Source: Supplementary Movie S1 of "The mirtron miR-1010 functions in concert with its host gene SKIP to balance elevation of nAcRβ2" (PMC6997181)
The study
The authors study miR-1010, a Drosophila microRNA made from a short intron (a "mirtron") of the gene SKIP, which encodes a protein that interacts with the Shal potassium channel. They ask what miR-1010 and its host gene do in embryos and larvae, and which genes miR-1010 targets.

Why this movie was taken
To look at where the host gene's regulatory region is active. Living embryos carry SKIP>Gal4 (Gal4 inserted downstream of the SKIP regulatory region) driving UAS>Gap43::mVenus, a fluorescent membrane marker. The authors assume miR-1010 shares SKIP's pattern, but note that the driver may not match endogenous SKIP exactly. Top panel: ventral view; bottom panel: lateral view. Each frame is a maximum projection of 20 confocal planes 3 µm apart, with colours inverted, so darker means more signal. The printed clock runs from 0 to 1600 min over 321 frames, about 5 min per frame (the methods say 6 min). No scale bar is visible in the first and last frames.

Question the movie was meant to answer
Where and when does the SKIP>Gal4 reporter signal appear during embryogenesis, and how does it change over time?

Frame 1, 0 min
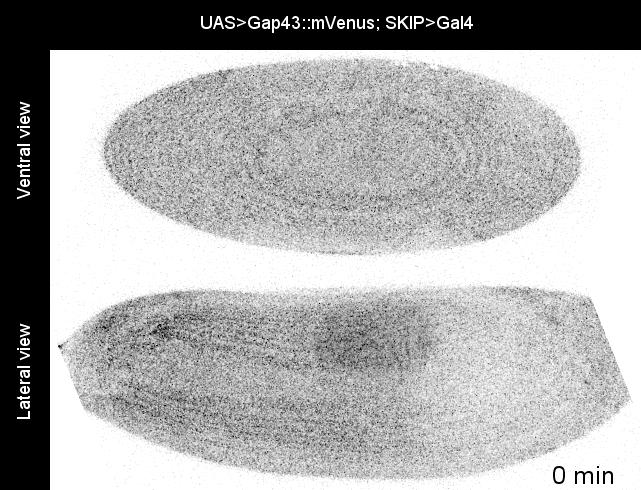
A Drosophila embryo builds its nervous system, muscles, gut and epidermis from a single-layered blastoderm in about a day. The question here is which of those cells switch on the regulatory region of SKIP, the gene whose short intron yields miR-1010. Cells using that region make Gal4, which binds UAS and drives Gap43::mVenus. The Gap43 sequence carries lipid anchors that hold mVenus at the plasma membrane, so expressing cells should show their outlines and any axons. Gal4 must be made before mVenus can be transcribed, translated and matured, so signal lags behind the regulatory activity, and stable mVenus can outlast it. The reporter reads host-gene activity, not mature miR-1010. Because SKIP protein interacts with Shal, a channel that carries A-type potassium current in fly neurons, neural expression is a reasonable guess.

At the start neither embryo shows convincing reporter expression. The ventrally viewed embryo has only a weak, grainy haze, with no cell borders, segmental pattern or nerve cord; its faint concentric rings follow the stacked optical sections. The laterally viewed embryo has a diffuse darker patch midway along its length, also without membrane outlines. That is probably yolk autofluorescence, though weak early expression cannot be excluded. The exact stage cannot be read from this frame.

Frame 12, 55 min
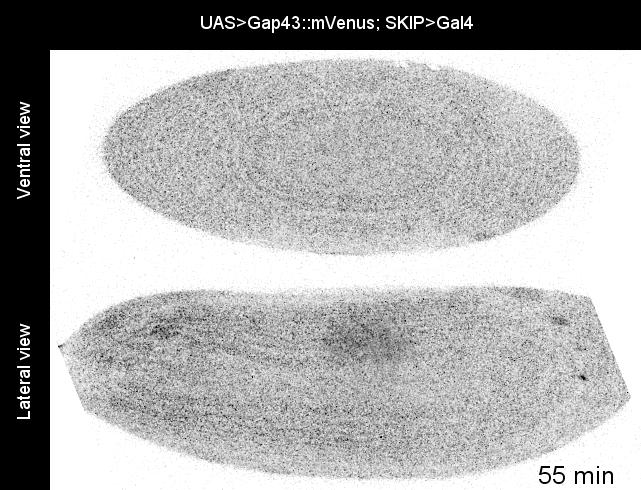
The SKIP regulatory region still drives no recognisable pattern in either embryo. The ventrally viewed embryo remains a uniform weak haze, with no cell outlines, segmental repeat or nerve cord, so any Gal4 made so far has not yielded enough mVenus to stand out.

The laterally viewed embryo does change: its diffuse mid-length patch gradually shrinks and pales, while the lighter region beside it evens out, mostly in the first 20 minutes. Expressing cells would be expected to accumulate this fairly stable membrane protein, so the shrinkage fits better with autofluorescent yolk being redistributed or covered as tissues move. That is an inference, because no cell movements can be resolved.

Two small foci near one pole of this embryo become clearer, one from about 10 to 20 minutes and the other by about 30, and both persist. They could be a few early expressing cells, but without membrane outlines, autofluorescent material is equally possible.

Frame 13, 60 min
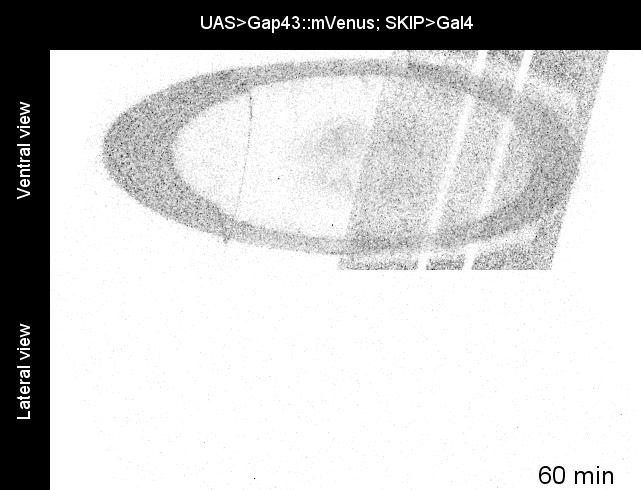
Nothing in this interval can be read as the embryos changing their SKIP-driven expression. The laterally viewed embryo vanishes completely between two consecutive time points, and the ventrally viewed one is cut into a hollow ring crossed by straight-edged bands. No cell could clear a membrane-anchored, fairly stable mVenus in 5 minutes, and tissues do not have such borders, so image data are missing or were wrongly masked in this frame.

The failure does refine an earlier reading. The same grain appears in bands beyond the ventral embryo's outline, so much of the uniform haze I described is probably background noise within the image mask, not weak fluorescence from the embryo.

Where that grain is absent, the ventral embryo shows a faint, diffuse mid-body patch without cell outlines. Autofluorescent yolk is the likelier source, though one damaged frame cannot exclude weak reporter expression.

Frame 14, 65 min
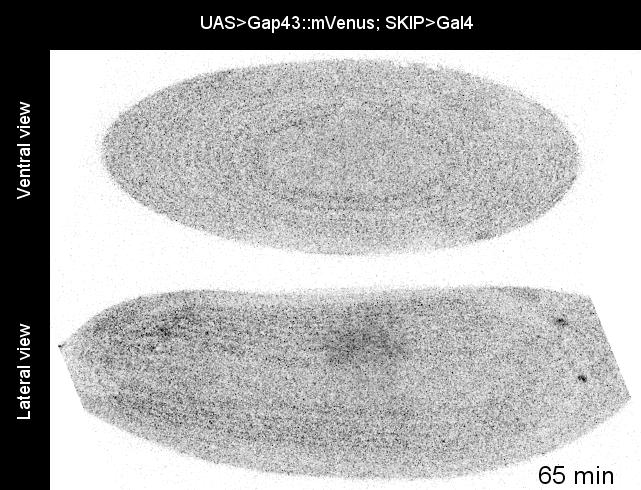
Neither embryo has visibly changed its SKIP-driven expression. Both return whole after one time point, which confirms that the 60-minute loss was a fault in the image data. Tissue and membrane-bound mVenus could not vanish and be rebuilt in 5 minutes.

The laterally viewed embryo still has its diffuse mid-length patch and the two compact foci near one pole. The persistence of the foci across the gap shows that they belong to the embryo or its surface and are not passing noise, but without cell outlines they could still be either expressing cells or autofluorescent material. A mottled darker area toward the opposite pole also lacks membrane borders, so I would not call it expression yet.

In the ventrally viewed embryo, the grain again hides the faint mid-body patch. Weak reporter signal could be hidden in the same way, so the SKIP region may be inactive or its product may still be below detection.

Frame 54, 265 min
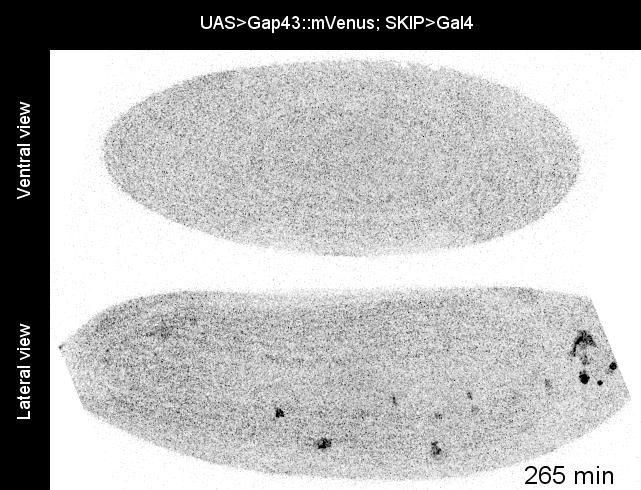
The laterally viewed embryo now switches on the SKIP reporter in a small number of separate cells or clusters. The two polar foci I left open darken steadily, and the upper one spreads into an arc by 165 minutes while smaller spots join beside it. Such growth favours accumulating mVenus over static autofluorescent material. The mid-length patch is nearly gone by about 115 minutes, as expected if it was yolk.

Expression in the trunk starts later: one cluster mid-body by 165 minutes, a second by 200, a third by 230, then several fainter ones nearer the polar group. The trunk clusters drift slowly away from that group, and those farther from it move more, so the tissue carrying them is probably lengthening.

Such sparse, staggered onset suggests that small sets of cells activate the region as they differentiate. Sensory-organ cells are one candidate, but no axons or dendrites are resolved. The ventrally viewed embryo still shows no pattern; it may be younger, or such cells may lie outside its view.

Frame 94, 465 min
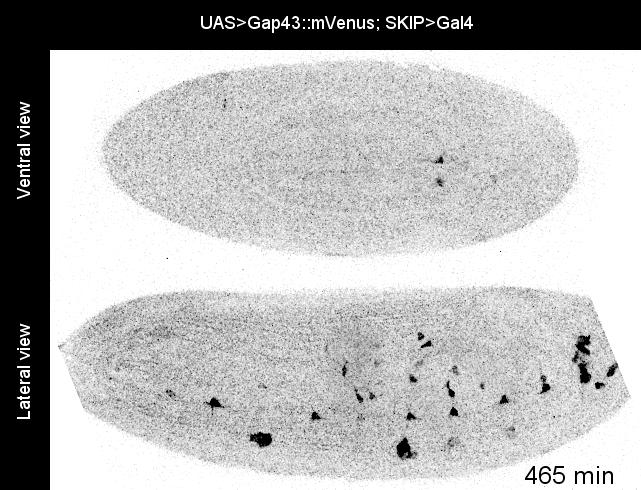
More SKIP-expressing cells are now differentiating, in an order that looks segmental. In the laterally viewed embryo, faint trunk spots darken into compact cells, several tapering at one end. One lengthwise row has spacings of roughly one unit or about two, as if each segment had an equivalent cell but some had not yet accumulated visible mVenus. Further cells appear dorsal to this row (assuming dorsal is up), including a pair by 430 minutes. Segmental repetition and tapered shapes favour sensory neurons. The diffuse mid-body haze that returns lacks cell outlines and is probably yolk in the gut.

The trunk stretches as it does so: cell displacement rises almost linearly with distance from the polar group, which hardly moves, amounting to roughly 18% elongation between 305 and 465 minutes. Germ-band retraction fits poorly, because it would carry the tail end itself; segments pulled toward the other end, as in head involution, are a guess.

The ventrally viewed embryo now expresses too: two cells, faint by 365 minutes, strengthen side by side, probably as bilateral partners across the midline. By about 435 minutes a thin process runs from the pair lengthwise along the midline, the first sign that these cells are neurons. An earlier single spot to one side fades by about 420 minutes.

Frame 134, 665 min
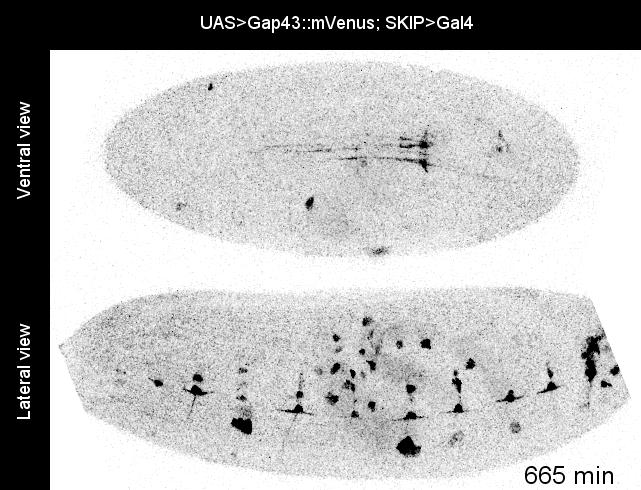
The SKIP-expressing cells now show themselves to be neurons, or at least many do, and the embryos begin to twitch. In the laterally viewed embryo, each cell of the segmental row sends thin processes both ways along the body axis, short by about 530 minutes and longer by 665. Some add a dorsal or ventral process, and new expressing cells fill in dorsal to several of them. This shape resembles bipolar or multidendritic sensory neurons, probably with axons heading for the nerve cord, though no target is visible. The scattered mid-body cells multiply without such processes, and the large clusters just ventral to the row stay compact, so other cell types may be included. Smooth cell drift gives way to jumps of up to about 2% of body length from about 460 minutes, probably the first muscle contractions.

In the ventrally viewed embryo, the bilateral pair sends parallel axons along the midline, suggesting CNS interneurons. A curved cluster near one pole strengthens from 500 minutes. At 640 the embryo rolls, bringing a line of large clusters into view along one flank and moving the pair sideways; by 645 the pair is back. The pair looks doubled during the roll, probably because it moved during the stack, so these appearances need not mean new expression.

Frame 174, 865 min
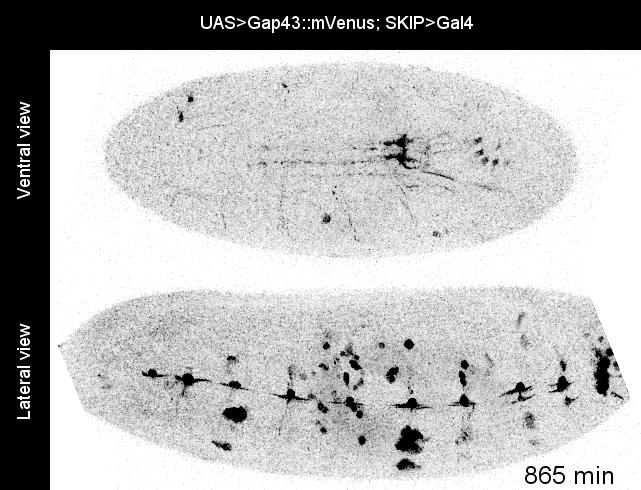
The SKIP-expressing sensory-like neurons are maturing: their pattern is largely set, and growth now lies mainly in their processes. In the laterally viewed embryo, cells above the first large cluster and in the mid-body take their places in the segmental row, extending lengthwise processes by about 730 to 765 minutes. By 865 many neighbours' processes nearly meet, consistent with bipolar dendrites spanning segments, possibly to sense stretch. The scattered mid-body cells keep changing places while the row holds its spacing, so they probably ride on the moving gut; enteroendocrine cells are one guess. Extra large clusters appear below the first ones at 765, vanish, then return at 865 as the row shifts dorsally, suggesting movement, with some cells perhaps recorded twice, rather than new expression.

In the ventrally viewed embryo, the bilateral cells' paired axon tracts persist while the cells themselves move about 4% of body length away from the tail, possibly the start of nerve cord condensation. Oblique processes from them toward the polar cluster become clear by 765. A roll at 775 again shows large clusters along one flank. Fine transverse processes appear on alternating sides as the body shifts, and several show at 865. They may be peripheral axons, but no connection to the cord is resolved.

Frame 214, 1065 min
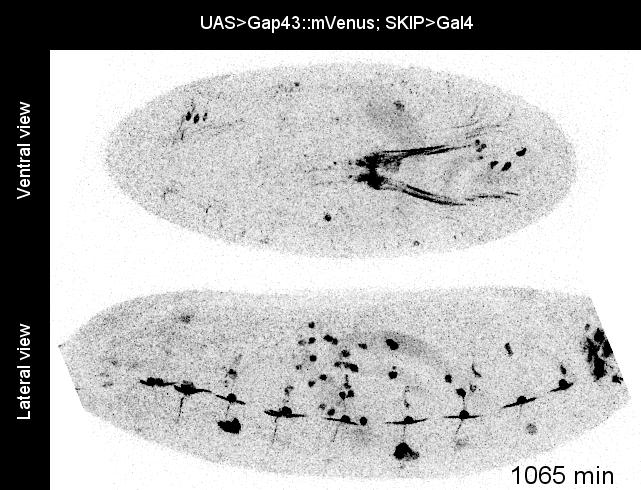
The SKIP-expressing neurons keep their identity while the CNS is reshaped and the embryos become strongly motile. In the ventrally viewed embryo, the bilateral cells move steadily away from the polar cells, by roughly 6% of body length, while the processes between them lengthen and thicken into a V of several strands. This resembles nerve cord condensation along the body axis, known in Drosophila embryos (PMC9905486), with attached nerves lengthening as the cord shortens; added axons or accumulating mVenus could also thicken them. The tracts on the opposite side are fainter at 1065 and may be shortening or leaving the imaged depth.

Rolls, each reversed within about 10 minutes, probably reflect muscle contraction. The ventrally viewed embryo shows its large lateral clusters at 935, 960 and 1000. At 975 it rolls the other way and reveals a row of bipolar neurons beside such clusters, with processes running toward the cord side: the same arrangement as in its neighbour. The laterally viewed embryo loses its row at 965 and 995, turning its back to us, and at 1015 rolls the other way so that the row rises to the upper edge.

After rolling, the row retains its lengthwise dendrite-like processes, and thin ventral ones, probably axons, are clearer on several cells. Scattered mid-body cells lie beside curved haze resembling a gut loop, supporting a gut location.

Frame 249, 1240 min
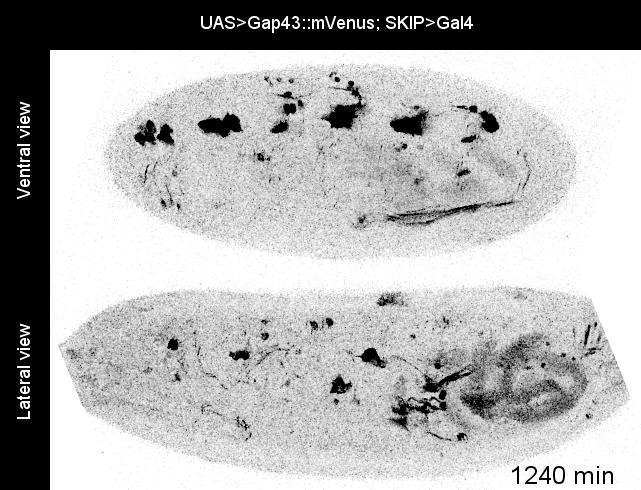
The SKIP-expressing circuit is now essentially stable, and rolling, probably muscle-driven, shows the laterally viewed embryo's other flank. At 1160 minutes its back turns past us, and from 1165 to 1175 the opposite flank lies almost still and inverted: nine bipolar neurons in one row with lengthwise dendrite-like arms, several with a process running ventrally, and six large clusters, one faint, just ventral to the last six neurons. The flank seen until now carries only two strong clusters, so the two sides of one animal express unequally there, while the neuron row is complete on both. The first flank returns by 1180, and by 1225 to 1230 it rolls upward and exposes a long ventral process in most segments, probably a sensory axon.

In the ventrally viewed embryo, the bilateral cells still move away from the tail, but more slowly (about 3% of body length from 1065 to 1215, against 5% from 865 to 1015), so cord condensation is probably slowing. Their nerves look smooth in quiet spells and split only in scattered time points such as 1120, 1150 and 1210, so the splitting probably reflects movement during the stack. The beaded midline tracts stay visible in quiet spells but are faint by 1230.

By 1240 both embryos have rolled: one shows large lateral clusters, the other wavy strands beside a coiled, gut-like haze, resembling its neighbour's cord-end nerves. Both probably share one expression pattern.

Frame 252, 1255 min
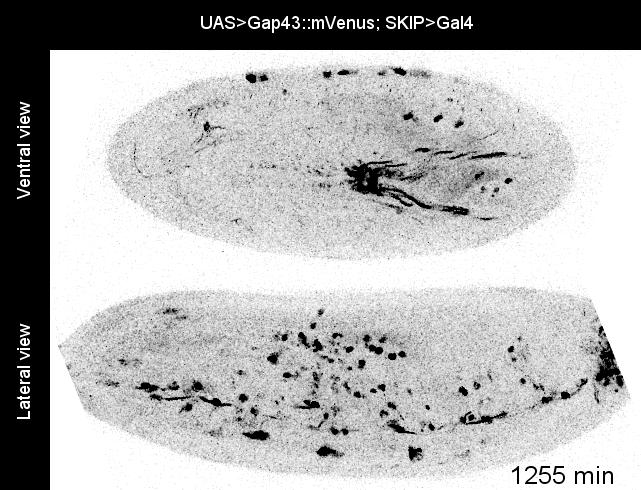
Muscle contraction probably rolls both embryos again, and the side views at 1245 and 1250 minutes give the clearest look yet at the SKIP-expressing sensory pathway. In the laterally viewed embryo, each neuron of the row stretches dendrite-like processes lengthwise, and most segments carry a long, partly beaded process running ventrally, as a sensory axon would. The other embryo, now side-on, has matching neurons at its upper edge and ventral processes. One turns lengthwise toward the compact cord cluster but fades before reaching it, so entry into the cord remains a guess.

The large clusters sit laterally, just ventral to this row; oenocytes are one candidate, since larval oenocytes form clusters of three to nine cells in the seven segments A1 to A7 (PMC5536354). They occupy six visible segments in one embryo. The flank of the other embryo now in view has only two strong ones, although its opposite flank showed six, so the driver may be patchy in these cells.

By 1255 the cord cluster and its V of nerves face us again, while the other embryo's row swings ventrally and many round mid-body cells come into view, probably on the gut. The row looks broken then, so some cells may have been recorded twice. Such rapid reappearance means changed view, not new expression.

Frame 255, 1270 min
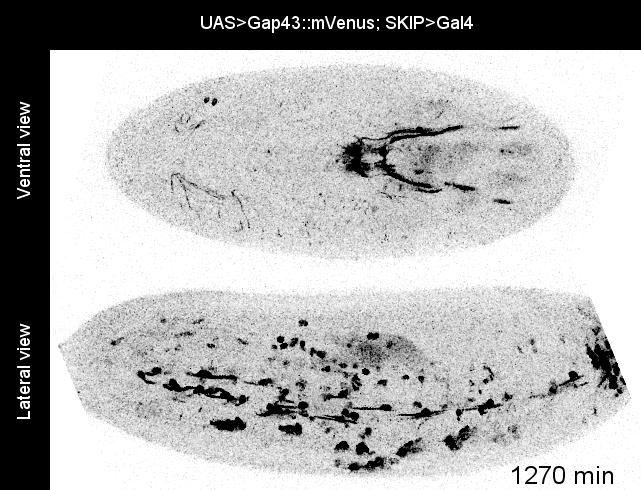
The embryos appear to pause and then resume muscle-driven movement, and the pause shows the circuit almost undistorted. At 1260 and 1265 minutes, the lateral row holds roughly one bipolar neuron per visible segment, with dendrite-like arms lying lengthwise and, on several, a thin ventral process that is probably the axon. The row hardly shifts between those two time points, while some round mid-body cells rearrange into an arc, further evidence that they sit on a gut moving independently of the body wall. In the ventrally viewed embryo, smooth nerves form a symmetrical V from the cord cluster.

By 1270 minutes, part of the row appears doubled, lateral clusters seem to multiply, and the nerves split and break. New neurons could not form so quickly; the embryos probably moved during the stack, so the projection recorded some cells more than once.

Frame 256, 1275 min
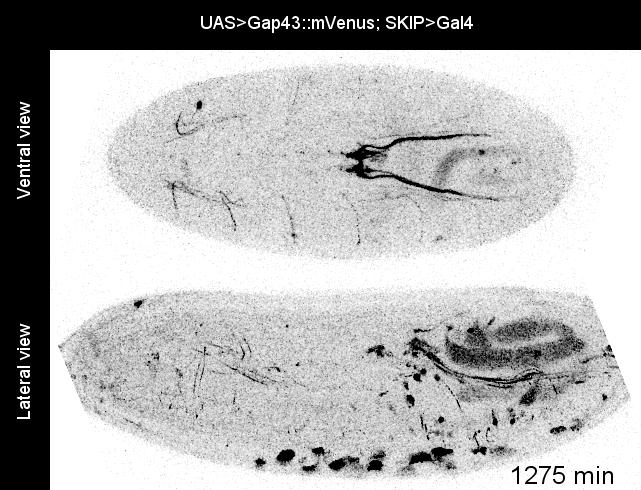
The laterally viewed embryo has probably rolled its ventral side into view, while its SKIP-expressing circuit stays intact. Its bipolar row disappears and several strands now run from the cord-end cluster along a thick, coiled haze that is probably gut. This matches the 1240-minute view and is far too fast for new nerve growth. The cord cluster lies on the far side of the embryo's middle, and a line of large clusters borders the lower edge, with short processes pointing toward the nerves. They probably belong to the opposite flank, which carried six at 1165 to 1175 minutes; the line looks longer here, as expected if movement during the stack recorded some twice.

The ventrally viewed embryo's nerves form an unbroken, smooth V again, and the paired spots near the other pole give way to one cell beside a curved process. Both support my reading that movement during the stack broke or duplicated structures at 1270. The other embryo's strands are wavy yet continuous, so its nerves may slacken when the body shortens.

Along one flank, fine beaded processes recur at regular intervals, strengthening the case for segmental peripheral axons; their entry into the cord is still unresolved.

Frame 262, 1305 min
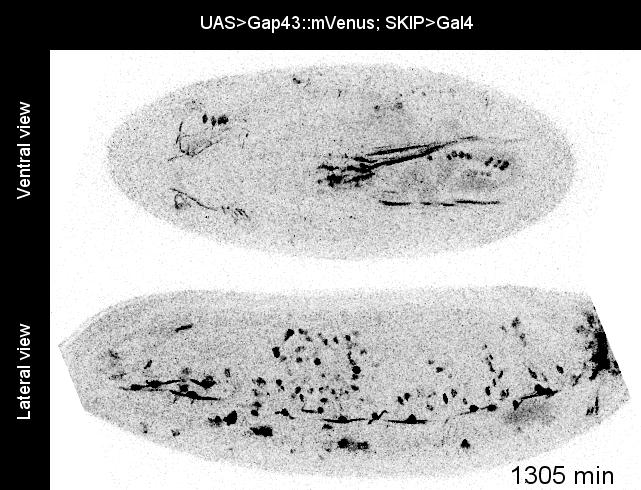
The SKIP-expressing circuit stays in place while the laterally viewed embryo, ventral side up, rolls back within about 15 minutes, probably by muscle contraction. At 1280 and 1285 minutes it shows the same anatomy as its neighbour: a cord-end cluster, diverging nerves beside a gut coil, and beaded processes repeating on the flank. This strongly supports one shared pattern. One nerve can be followed almost to the pole that holds the dark polar group, so axons of tail sensory neurons may enter the cord there, though motor axons are equally possible.

By 1295 and 1300 minutes the lateral row is back and nearly still, with one bipolar neuron in most segments, ventral processes and only two strong lateral clusters, the same flank as before the roll. The longer line of clusters at 1275 therefore came from the opposite flank, perhaps with some cells recorded twice.

At 1305 the laterally viewed embryo moves again and the other, already moving at 1300, continues: the row and the nerves look split, and evenly spaced dots line up in the ventrally viewed embryo, as if single cells were recorded repeatedly during the stack.

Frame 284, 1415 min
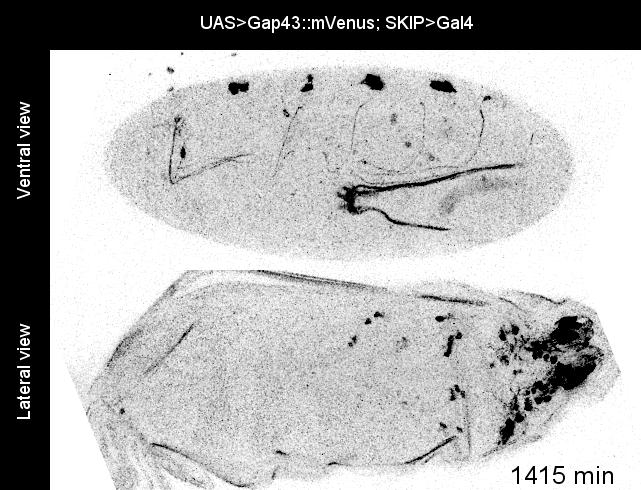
The SKIP-expressing circuit stays intact, but the laterally viewed animal abruptly changes position and shape, and it is probably hatching. Until 1410 minutes, quiet spells leave one bipolar neuron in most segments, with ventral processes clear at 1380, and bouts of movement blur the row again. By 1415, one time point later, the row and mid-body cells are gone, folded sheets, perhaps eggshell, surround a nearly empty region, and the body narrows around two dense lobes of expressing cells at the tail-side pole. Smaller clusters lie roughly mirror-image across the midline, so the animal has probably turned its dorsal or ventral face to us. Wrinkled material spills past the former egg outline at the head end, as if the head were pushing out there; without seeing the animal leave, a violent roll or a ruptured egg remains possible. The lobes are too large and sudden to be new expression.

The ventrally viewed embryo rolls less, exposing four evenly spaced flank clusters from 1405. Fine segmental processes there curve toward the midline, and some turn alongside the thick nerve toward the cord cluster. This strengthens the case for axons entering the cord, though their junctions stay unresolved.

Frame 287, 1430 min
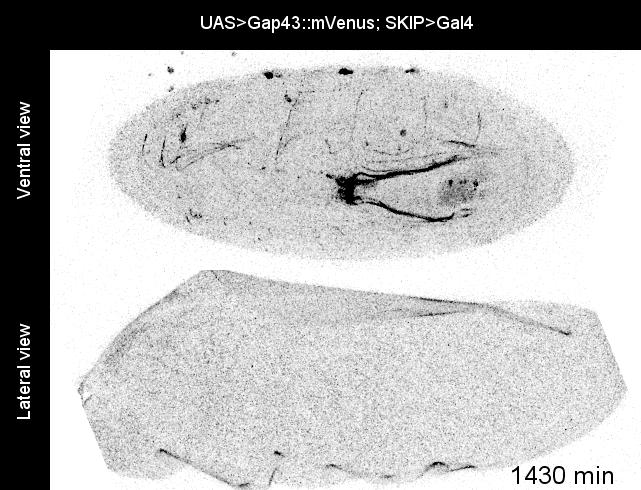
The laterally viewed animal has almost certainly hatched: between 1415 and 1420 minutes every SKIP-expressing cell leaves with it, and only creased, motionless membrane remains through 1430. That supports hatching over the violent roll I left open. The folds are probably the autofluorescent vitelline membrane, since they contain no cells and keep their shape as living tissue would not. The loss says nothing about the SKIP region switching off, because mVenus in all those cells could not disappear within 5 minutes. The exit itself falls between time points, so its direction is not seen.

The ventrally viewed embryo is still inside its shell with its circuit intact. It lies nearly still until 1425, when its anterior nerve processes begin to split into several strands. By 1430 it has probably rolled: the flank clusters slide toward the edge, the V of nerves looks more symmetrical, and the nerve ends and gut-side cells repeat as if recorded while moving. Muscle contraction, rather than new expression, explains this.

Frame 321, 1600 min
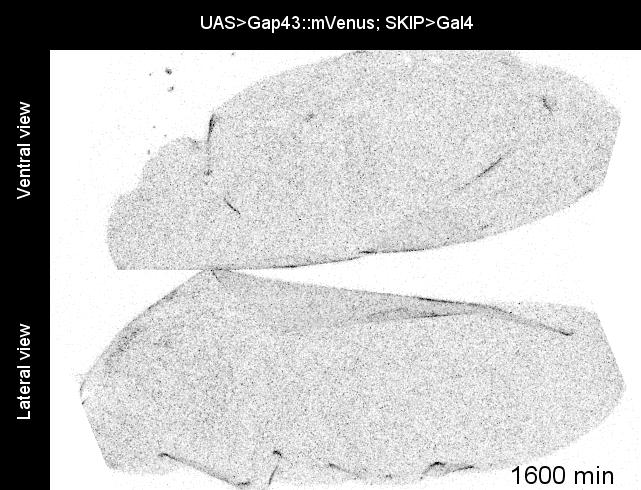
The second animal now hatches, with its SKIP-expressing circuit still labelled. Until 1530 minutes it stays in the egg with the cord cluster and V of nerves intact. At 1535 the head end bulges out beyond the old egg outline, carrying fine labelled strands, while the nerves inside bend sharply. By 1540 the cord cluster has passed out of view at that end while the tail still lies inside a creased shell, so the animal leaves head first. Its nerves then look straighter and longer than before, probably because the freed body extends.

At 1535 one thick nerve runs from the cord side almost into expressing cells at the tail, and at 1545 a branch approaches one of two dense terminal clusters. This strengthens the case for axons of tail sensory neurons, although the contacts are unresolved. Round expressing cells lie within a clear loop between the nerves, supporting a gut location. The tail slides slowly forward, roughly 10% of body length between 1545 and 1570; it is still inside at 1585 and gone at 1590, leaving just the folded shell.

Expression therefore began sparsely and staggered, became neuronal and segmental, and persisted to hatching. The final loss reflects departure, not SKIP shutting off.

